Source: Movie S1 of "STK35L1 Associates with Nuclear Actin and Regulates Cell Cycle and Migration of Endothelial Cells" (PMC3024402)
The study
The authors examine the serine/threonine kinase STK35L1 in cultured human umbilical vein endothelial cells (HUVECs). They express EGFP-tagged pieces of the protein to see which parts affect its location and its binding partners, and use siRNA to test its function.

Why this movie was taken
It follows one short piece in living cells. HUVECs were transfected with EGFP-PDM, EGFP fused to amino acids 170–204 of STK35L1, which contain a predicted class III PDZ domain-binding motif. Green shows where this fusion protein is; there is no other marker. Single panel, fluorescence microscopy. Pictures were taken every 4 min for about 90 min; the printed clock runs from 3:36:06 to 5:04:06 (h:min:s). What clock zero refers to is not stated. Scale bar 100 µm. The movie was edited, so some frames may be repeats or holds; any white arrows were added by the authors.

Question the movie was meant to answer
Where in living endothelial cells is EGFP-PDM found, and does its distribution change over time as the cells behave?

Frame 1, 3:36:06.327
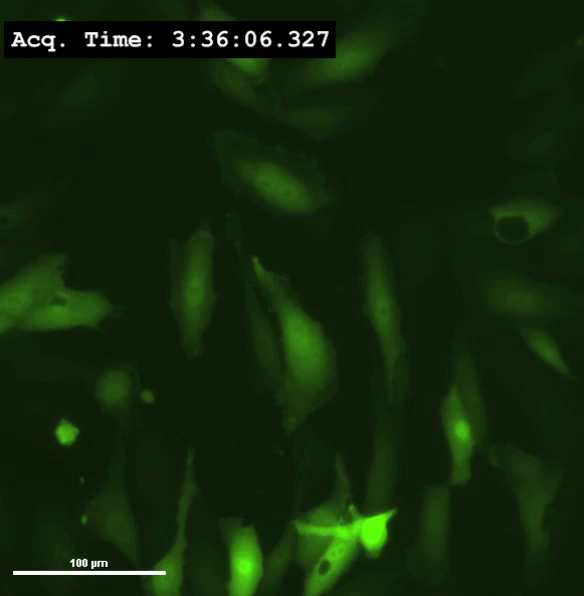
Human umbilical vein endothelial cells normally line a vessel as a flat sheet, held by cell junctions and adhesions to the matrix and shaped by actin; in sparse culture they spread, elongate and crawl. These cells express EGFP fused to 35 residues of STK35L1 that hold almost none of its kinase domain. PDZ domains sit in many scaffold proteins at membranes, junctions and actin fibres. The shorter form STK35 (Clik1) was reported to follow the actin-associated PDZ-LIM protein CLP-36 onto stress fibres in osteosarcoma cells, but endothelial cells did not reproduce that relocation or the binding (PMC2737284). The movie therefore asks whether this short motif alone can anchor EGFP somewhere, and whether that changes as the cells behave.

At this point EGFP-PDM fills most cells diffusely, in both cytoplasm and nucleus, with no clear fibres or junctional lines. Many nuclei look brighter, with small dark spots that are probably nucleoli excluding the protein; full-length EGFP-STK35L1 instead accumulates in nuclei and nucleoli of endothelial cells (PMC2737284), so this piece probably lacks that targeting. At roughly 30 kDa, the fusion could diffuse through nuclear pores, so nuclear signal alone does not show active import; the thicker cell centre also adds brightness in widefield. Expression varies widely, as expected after transfection. Most cells are spread or spindle-shaped, with gaps between labelled neighbours. One very bright cell has a compact body with stiff-looking processes, perhaps retracting or stressed, and another surrounds a large signal-free space, probably a vacuole.

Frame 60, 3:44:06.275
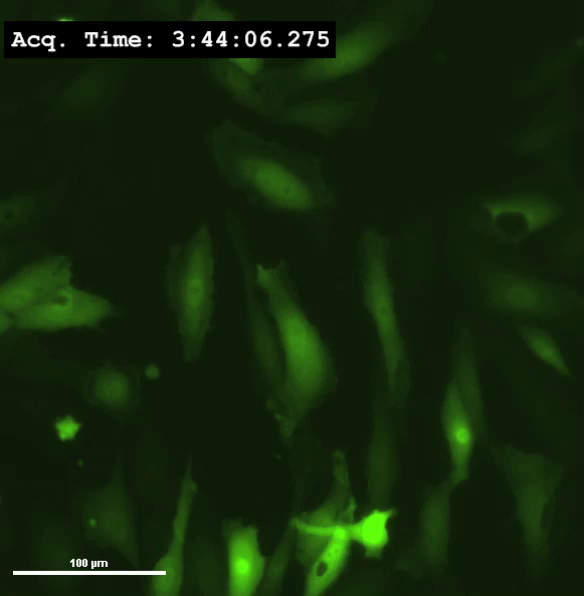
The endothelial cells are remodelling their edges while their bodies stay almost in place, as expected when actin-driven protrusion and local retraction turn over within minutes. The large central cell changes its narrow upper tip into a shorter, blunter, forked one, and its opposite end pushes out a small irregular ruffle to one side. Beside the very bright compact cell, a neighbour's slender process becomes broader and more ragged at its end. The bright cell itself draws in one pointed corner and looks rounder, which fits the earlier guess of contraction or stress but does not prove it.

EGFP-PDM still fills cytoplasm and nucleus, with no shift between them. It is also present in the new ruffles, where the slightly brighter patches could be motif binding to cortical actin or membrane scaffolds, or simply folded, thicker cytoplasm; without a plain EGFP or membrane control, these cannot be separated.

A small labelled round body moves about 15 µm, probably a loosely attached cell fragment.

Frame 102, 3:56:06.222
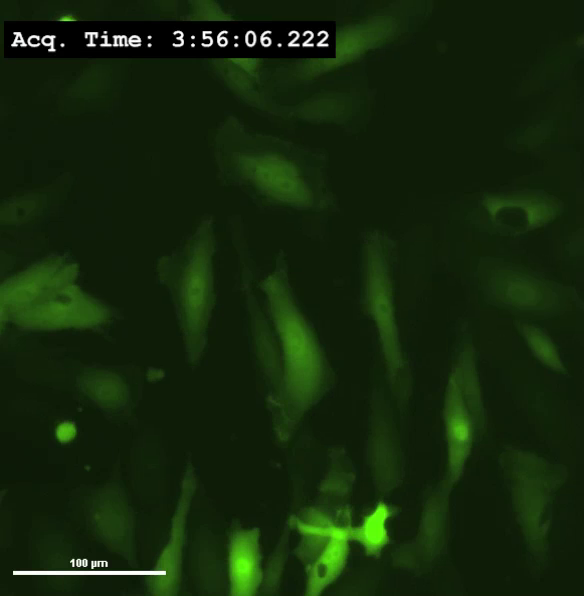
The endothelial cells are cycling their margins through protrusion and folding, and EGFP-PDM follows that cycle. The large central cell's lower ruffle flattens by 3:48. A thin sheet with a fine brighter rim then appears at 3:52, where the authors place their arrow, and by 3:56 the rim is a clear wavy line along that edge. This fits a lamella spreading and then lifting into a new ruffle, probably through Rac- and Arp2/3-driven actin assembly. The rim is brighter than the thin sheet behind it, so the motif may bind cortical scaffolds there, but folded membrane and cytoplasm could give the same line.

The neighbour of the very bright cell makes an edge structure at the same time: its widening process carries a thin curved EGFP-PDM rim at 3:52. By 3:56 that rim is gone and the process has become a broad, faint sheet crossed by brighter bands, so a rim can disperse within one 4-minute interval while the edge keeps spreading. The spindle cell on the other side of the central cell pushes out a side lobe. Cell bodies barely move, and nuclear signal persists.

A small star-shaped cell or fragment rounds up, probably losing adhesion. The very bright cell is angular again, so its earlier rounding was not steady contraction.

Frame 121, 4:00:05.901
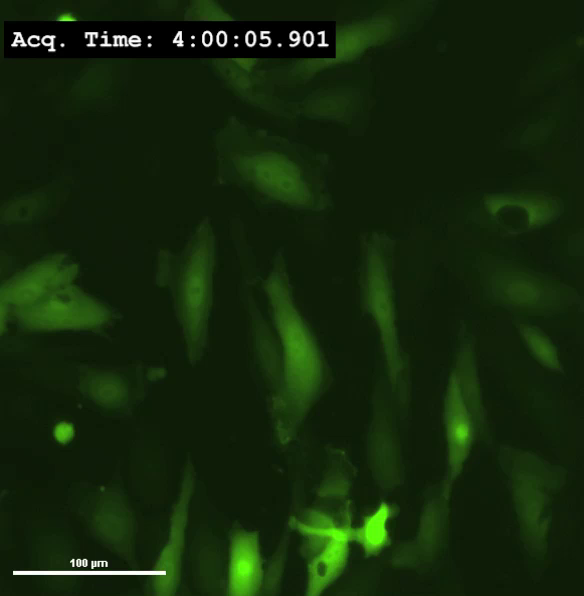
The neighbour of the very bright cell makes an EGFP-PDM rim for the second time, so the rim looks like a recurring stage of margin remodelling in more than one endothelial cell. Its sheet had lost the curved rim of 3:52 by 3:56, and now gains a thin, beaded line along its outer margin. A flat lamella is normally thinnest there, so dilute cytoplasm alone should be dim. Either the edge has folded upward, or the motif is held by PDZ proteins in the actin-rich cortex. The cell body behind the sheet also begins to move: where it shows beyond the very bright cell's process, on the side away from the sheet, it shrinks while the sheet brightens, probably the body starting to follow its front.

Meanwhile the central cell's wavy rim breaks up and its side ruffle fades, leaving small bright patches near the tip. The rim therefore lasts only minutes, as expected if actin-driven folds collapse and any bound protein disperses. Its opposite end goes from forked to a single taper.

The spindle cell's side lobe becomes a squarer flap, and the broad cell above gains small bright points along its lamella edge. Nuclear and cytoplasmic signal persists, so any edge enrichment involves only a small share of the protein.

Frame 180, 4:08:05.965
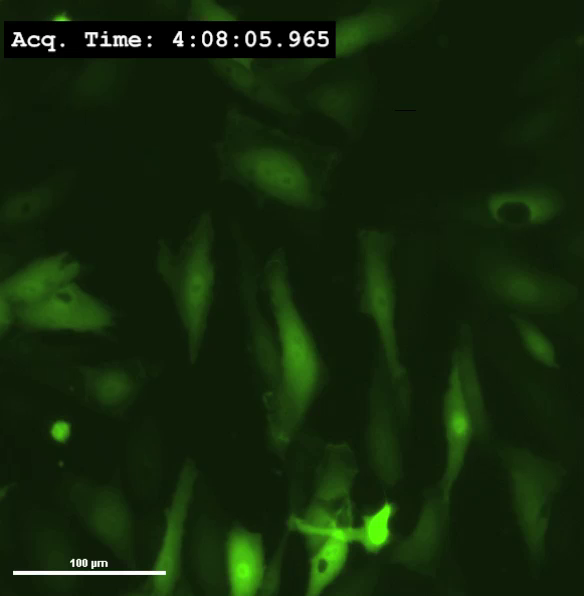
The central endothelial cell keeps rebuilding ruffles along one flank, so EGFP-PDM's edge signal appears and disappears with the margin. By 4:04 the remaining patches have gathered into a small, curled bright structure at the lower tip, at the authors' arrow. By 4:08 it has weakened, and a new looped rim stands out about 25 µm farther up the same side. That is roughly 12 minutes after the earlier rim, suggesting repeated local actin assembly, probably Rac-driven, rather than a stable EGFP-PDM deposit.

The neighbour of the very bright cell now hauls its cell body after its front. The part of the body showing behind the very bright cell's process has almost disappeared by 4:08, while the sheet ahead of the process brightens, probably because cytoplasm moves forward under or past that process. Its margin carries a longer rim at 4:04 that thins to a faint line across the front by 4:08, so fold opening or release of bound protein can proceed while the cell advances.

The small round body seen earlier beside a dim cell becomes a faint smear by 4:04, as if it flattened, burst or came away. The looped rim still allows cortical PDZ binding.

The spindle cell's flap narrows to a pointed wing. Most other cell bodies barely move, and the nuclear and cytoplasmic pool persists.

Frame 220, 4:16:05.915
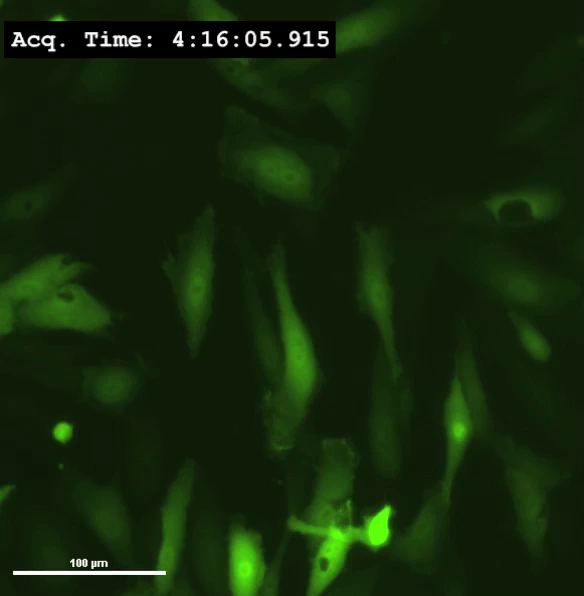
The endothelial cells now build EGFP-PDM rims across blunt ends as well as flanks. By 4:12 the central cell's looped flank rim has weakened while its tip again carries a small bright curl. By 4:16 the curl has opened into a blunt end traced by a thin line, with only a small flank patch left. The neighbour of the very bright cell, even-edged at 4:08, squares off its facing end, advances a few micrometres and regains a broken rim. Actin-driven spreading followed by edge folding probably explains both. Because the rim returns as the edge reshapes, recruitment to newly assembled cortex is plausible, but a folded margin remains an equal alternative.

Elsewhere, edges withdraw: the spindle cell's wing shrinks to short jagged points, probably where adhesions still hold, and the small elongated cell loses its pointed tail and becomes rounder. The cytoplasmic and nuclear pool shows no matching shift, so the rims still involve little of the protein.

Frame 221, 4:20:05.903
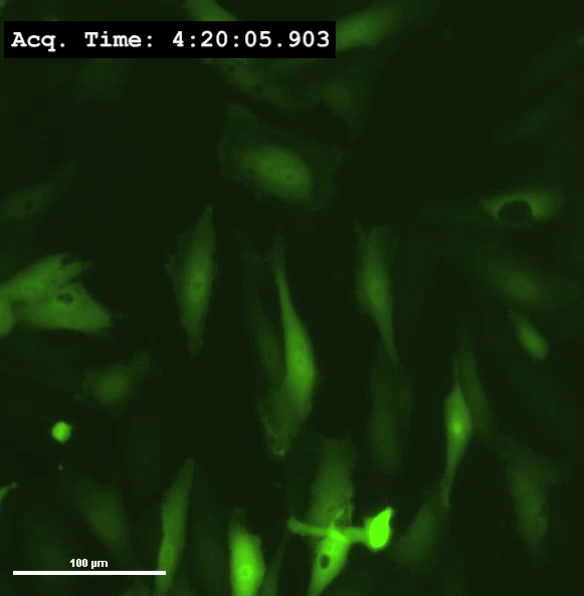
The endothelial cells flatten some rims while gathering EGFP-PDM at others, so the edge signal depends on the local state of each margin. The neighbour of the very bright cell loses its broken rim within one 4-minute interval. Its blunt front neither withdraws nor advances much but becomes smooth and faint, as if a fold had settled back into the sheet or bound protein had dispersed. Behind that front, most of the remaining dim gap between its body and sheet closes, and a nucleus-like outline shows on the front side of the very bright cell's process. The body has therefore largely crossed the process, and moving cytoplasm may itself help to smooth the sheet. The central cell's tip stays sharply marked, so focus drift alone is an unlikely cause of the rim loss.

In that central cell, the flank patch gives way to a wider, thin lamella with a fine irregular edge, while its blunt end tapers to a point holding a small bright spot. Actin assembly probably spreads the flank while the tip folds or contracts; cortical PDZ binding remains possible.

Elsewhere, the dim cell near the bright rounded cell extends a broad lobe, and a spindle cell to the central cell's other side withdraws its thin tail by about 10 µm, probably after adhesion release. The diffuse cytoplasmic and nuclear pool persists.

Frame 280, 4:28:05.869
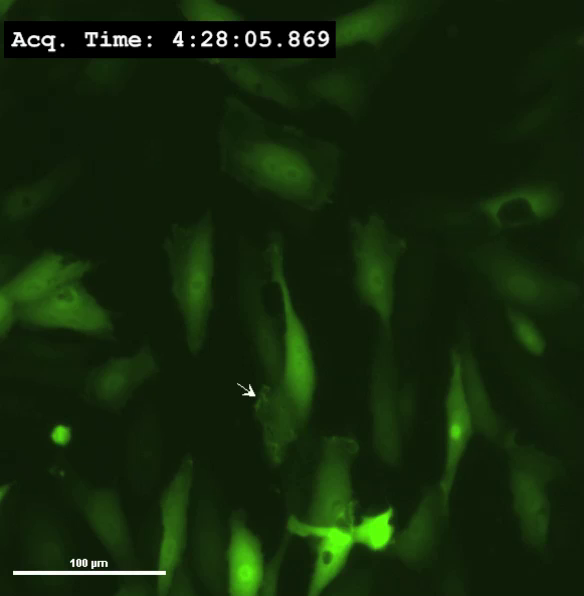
The endothelial cells rebuild EGFP-PDM rims where they had just vanished, which shows that rim loss is reversible. The neighbour of the very bright cell keeps a faint, smooth front through 4:24, then by 4:28 carries a line across its blunt end with a curled corner. Its front has barely advanced, so new rims do not require net protrusion. The curl favours a lifted ruffle, though PDZ binding to freshly assembled cortical actin could add signal.

In the central cell, loops replace the single bright spot at the tip by 4:24 while a patch appears higher on the flank. By 4:28 that patch is a ragged fold, at the authors' arrow, and the tip loops have weakened. Local assembly and collapse explain this better than protein travelling along the edge.

The spindle cell on its other side withdraws about 25 µm of tail, mostly by 4:24, while its opposite end broadens, probably rear release coupled to front spreading. The cytoplasmic and nuclear pool persists.

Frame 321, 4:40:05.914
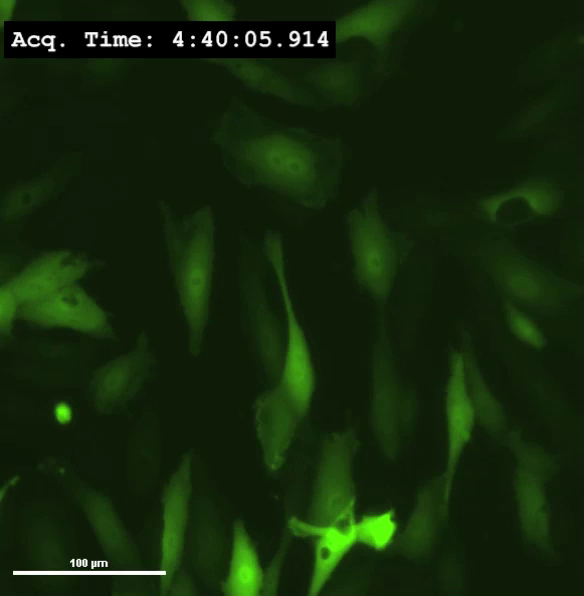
The slender cell near the very bright cell now loses the most concentrated EGFP-PDM signal among the spread cells. Its compact bright spot, nearly three times brighter than the surrounding cytoplasm at 4:28, weakens at 4:32 and by 4:36 is a round body about 8 µm across at the cell's margin. By 4:40 it is almost gone, leaving a small bump and a broader, gently brighter region ahead that is closer to the size of other cells' nuclei. Total signal in the cell does not fall, so the protein spreads out rather than leaving. A compact nucleus may have flattened, or a thick lump beside the nucleus may have collapsed; the move to the margin favours a lump.

The spindle cell that was withdrawing its tail shifts its nucleus about 13 µm toward its front, while that end extends and a side point persists as a faint flap. Front protrusion and rear release, probably with actomyosin pulling the nucleus, would explain this. EGFP-PDM stays nuclear and cytoplasmic there, with no lasting front accumulation.

In the central cell, the ragged flank fold flattens into a smooth lamella by 4:32, leaving a fine line near the tip. By 4:36 bright, jagged EGFP-PDM folds crowd that lower margin, and by 4:40 most have settled, leaving a thin flank line and a small tip spot. The sheet survives each fold, so ruffling is not simply retraction. The neighbour of the very bright cell loses its curled rim and becomes ragged. These rapid returns fit transient cortical PDZ binding or folded cytoplasm equally well.

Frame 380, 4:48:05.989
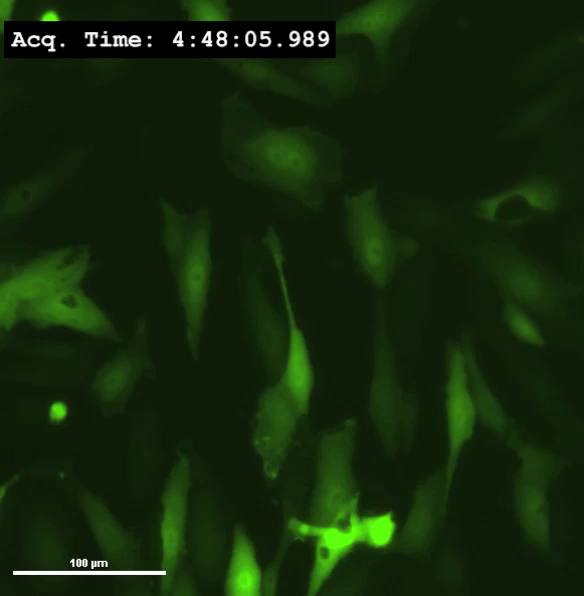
The endothelial cells rebuild EGFP-PDM edge structures within a single 4-minute interval. By 4:44 the central cell's flank line and bright tip spot have largely dispersed into a smooth margin and a slightly extended tip. By 4:48 jagged bright folds cover the lower flank, and a small loop caps the tip. Actin-driven ruffling explains this; cortical PDZ binding could contribute, but folding alone suffices. The cell's opposite process thins to a strand, probably stretched under tension between the body and a remaining adhesion.

The migrating spindle cell carries its nucleus roughly another 7 µm forward. Its front advances and broadens, and its faint side flap fills and widens from 4:44, so it keeps translocating while maintaining a second protrusion. EGFP-PDM still fills its nucleus and cytoplasm.

The very bright cell changes mainly after 4:44: its angular end rounds, and a bead appears in its thinning process. This probably reflects contraction or loss of adhesion, but not necessarily death. Its neighbour's ragged front becomes squarer and advances about 8 µm.

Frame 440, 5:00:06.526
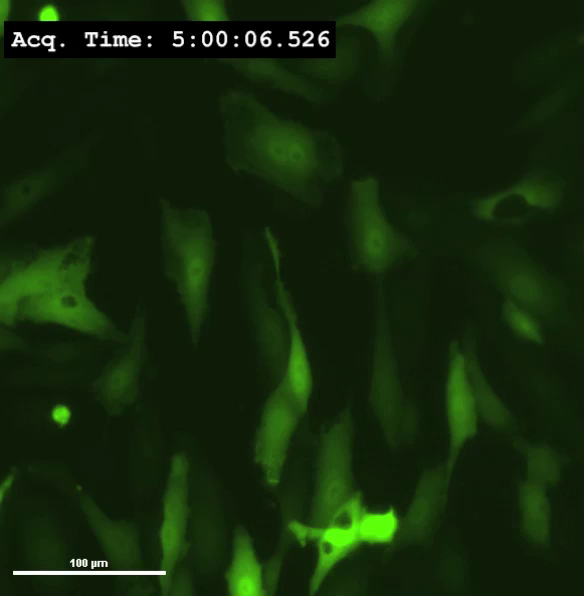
The endothelial cells convert folds back into thin sheet while the migrating one keeps translocating. In the central cell, jagged EGFP-PDM folds persist along the lower flank through 4:56. By 5:00 most have gone, leaving a short line across a tip about 4 µm farther out. The lower lobe narrows and brightens overall, so thickness alone can raise its signal; binding at the tip remains possible. The strand at its opposite end becomes wavy with a broader base, suggesting that tension eases and cytoplasm refills it while its end stays attached.

The migrating spindle cell advances its front by about 9 µm, its rear follows by a similar distance, and its nucleus moves about 5 µm. Another cell fills its notched front with lamella as its tail shortens. EGFP-PDM stays nuclear and cytoplasmic in both.

The very bright cell loses its bead and regains an angular end by 4:52, then splays its process, so its rounding was reversible rather than progressive detachment. Its neighbour's ragged front fades into a tapered edge.

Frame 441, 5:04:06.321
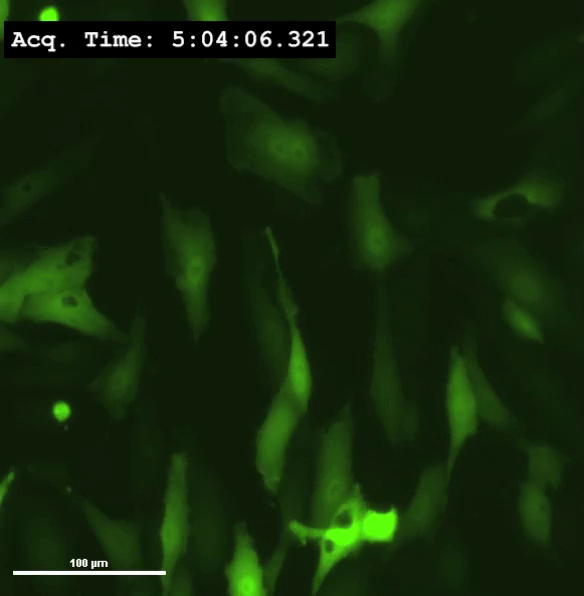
The central endothelial cell again converts folds to sheet while EGFP-PDM stays mostly diffuse. The line across its lower tip breaks into small, weaker patches as the tip tapers and reaches about 4 µm farther. Its lower flank, ragged at 5:00, becomes smoother. This fits a ruffle settling back into a spreading edge, with any cortically bound motif released. The lobe behind the tip brightens a little more without an edge rim, probably as cytoplasm keeps filling it from the narrowing body. The opposite strand bulges near its base but thins farther out, probably as cytoplasm redistributes along a still-attached process.

The very bright cell's neighbour extends its tapered edge by roughly 3 µm without a clear rim, so protrusion need not be accompanied by enrichment. The spindle cell with the lamella-filled front develops a small bright knob beside its nucleus, perhaps a local fold or contraction. In the paired cells at the edge of the field, the signal-poor gaps in the lamella shift but remain open.

Across the movie, EGFP-PDM remains nuclear and cytoplasmic, with brief, recurrent edge enrichment. That pattern is compatible with transient PDZ or actin-linked binding, but thickness remains uncontrolled.

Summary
In sparse culture, endothelial cells crawl by actin-driven protrusion, adhesion and rear release. EGFP-PDM reports where a 35-residue piece of STK35L1 goes meanwhile. From 3:36 it fills cytoplasm and nucleus, sparing probable nucleoli. Margins then cycle between thin sheet and ruffle. In the central cell, bright edge structures form at 3:56, loop at 4:08, cross the blunt end at 4:16, and return as ragged folds at 4:36 and 4:48, with flatter margins between. The very bright cell's neighbour makes similar rims at 3:52, 4:00, 4:16 and 4:28. Rims form and disperse in minutes, fitting fold collapse, release of bound protein, or both.

Several cells relocate. The central cell's lower tip advances roughly 42 µm; its body narrows and its nuclear region follows by about 20 µm, while the lobe behind the tip fills and brightens and the opposite process thins to a strand. The very bright cell's neighbour moves its body past that cell's process, mostly between 3:56 and 4:20. A spindle cell withdraws its tail from 4:20 and carries its nucleus about 45 µm overall, mostly after 4:20, and the broad cell above shifts its nucleus about 25 µm. These cells move in different directions and others hardly move, so stage drift is not the cause. The very bright cell's shape changes are partly reversible. The diffuse pool persists to 5:04.

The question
The movie answers this partly. It clearly shows EGFP-PDM in both cytoplasm and nucleus of most labelled cells throughout (compare 3:36 and 5:04). It also shows that the edge signal is dynamic: it appears at ruffling margins (3:56, 4:08, 4:28, 4:48) and fades as they flatten (4:20 in the neighbour, 5:04 in the central cell). The migrating spindle cell shows no lasting front enrichment, so movement alone does not require it. The movie cannot show whether the motif binds cortical proteins or merely fills thicker folds, because it has no plain EGFP, motif mutant, actin or membrane marker. It does not test PDZ binding or kinase function.

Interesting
1. One slender cell holds a compact spot two to three times brighter than its surroundings until 4:28. The spot becomes a round body at the margin at 4:36 and is almost gone by 4:40, leaving a broader, weakly brighter region. The spot is smaller than other cells' nuclei, and the cell's total signal does not drop. A compact nucleus may have flattened, or a thick lump may have collapsed; nuclear export is not needed. I am confident of the change, not of its cause. A DNA dye, co-expressed mCherry and confocal stacks would test this.

2. Signal-free spaces persist in several cells, and the large one becomes more oval. Others enlarge or appear in the broad paired cells and around the very bright cell. They could be vacuoles, openings through thin cytoplasm, or gaps enclosed by processes. My confidence in any one reading is low. A membrane marker, fluid-phase dextran and confocal stacks would separate them.

3. The strongest ruffling and the largest nuclear displacement occur in different cells, yet both strongly ruffling cells also move their bodies toward the ruffling end. Ruffles may therefore mark slower or less firmly adhering protrusions, not failed ones. This is tentative, from few cells. Tracking many cells with actin and paxillin markers, then varying matrix density or inhibiting Arp2/3, would test it.

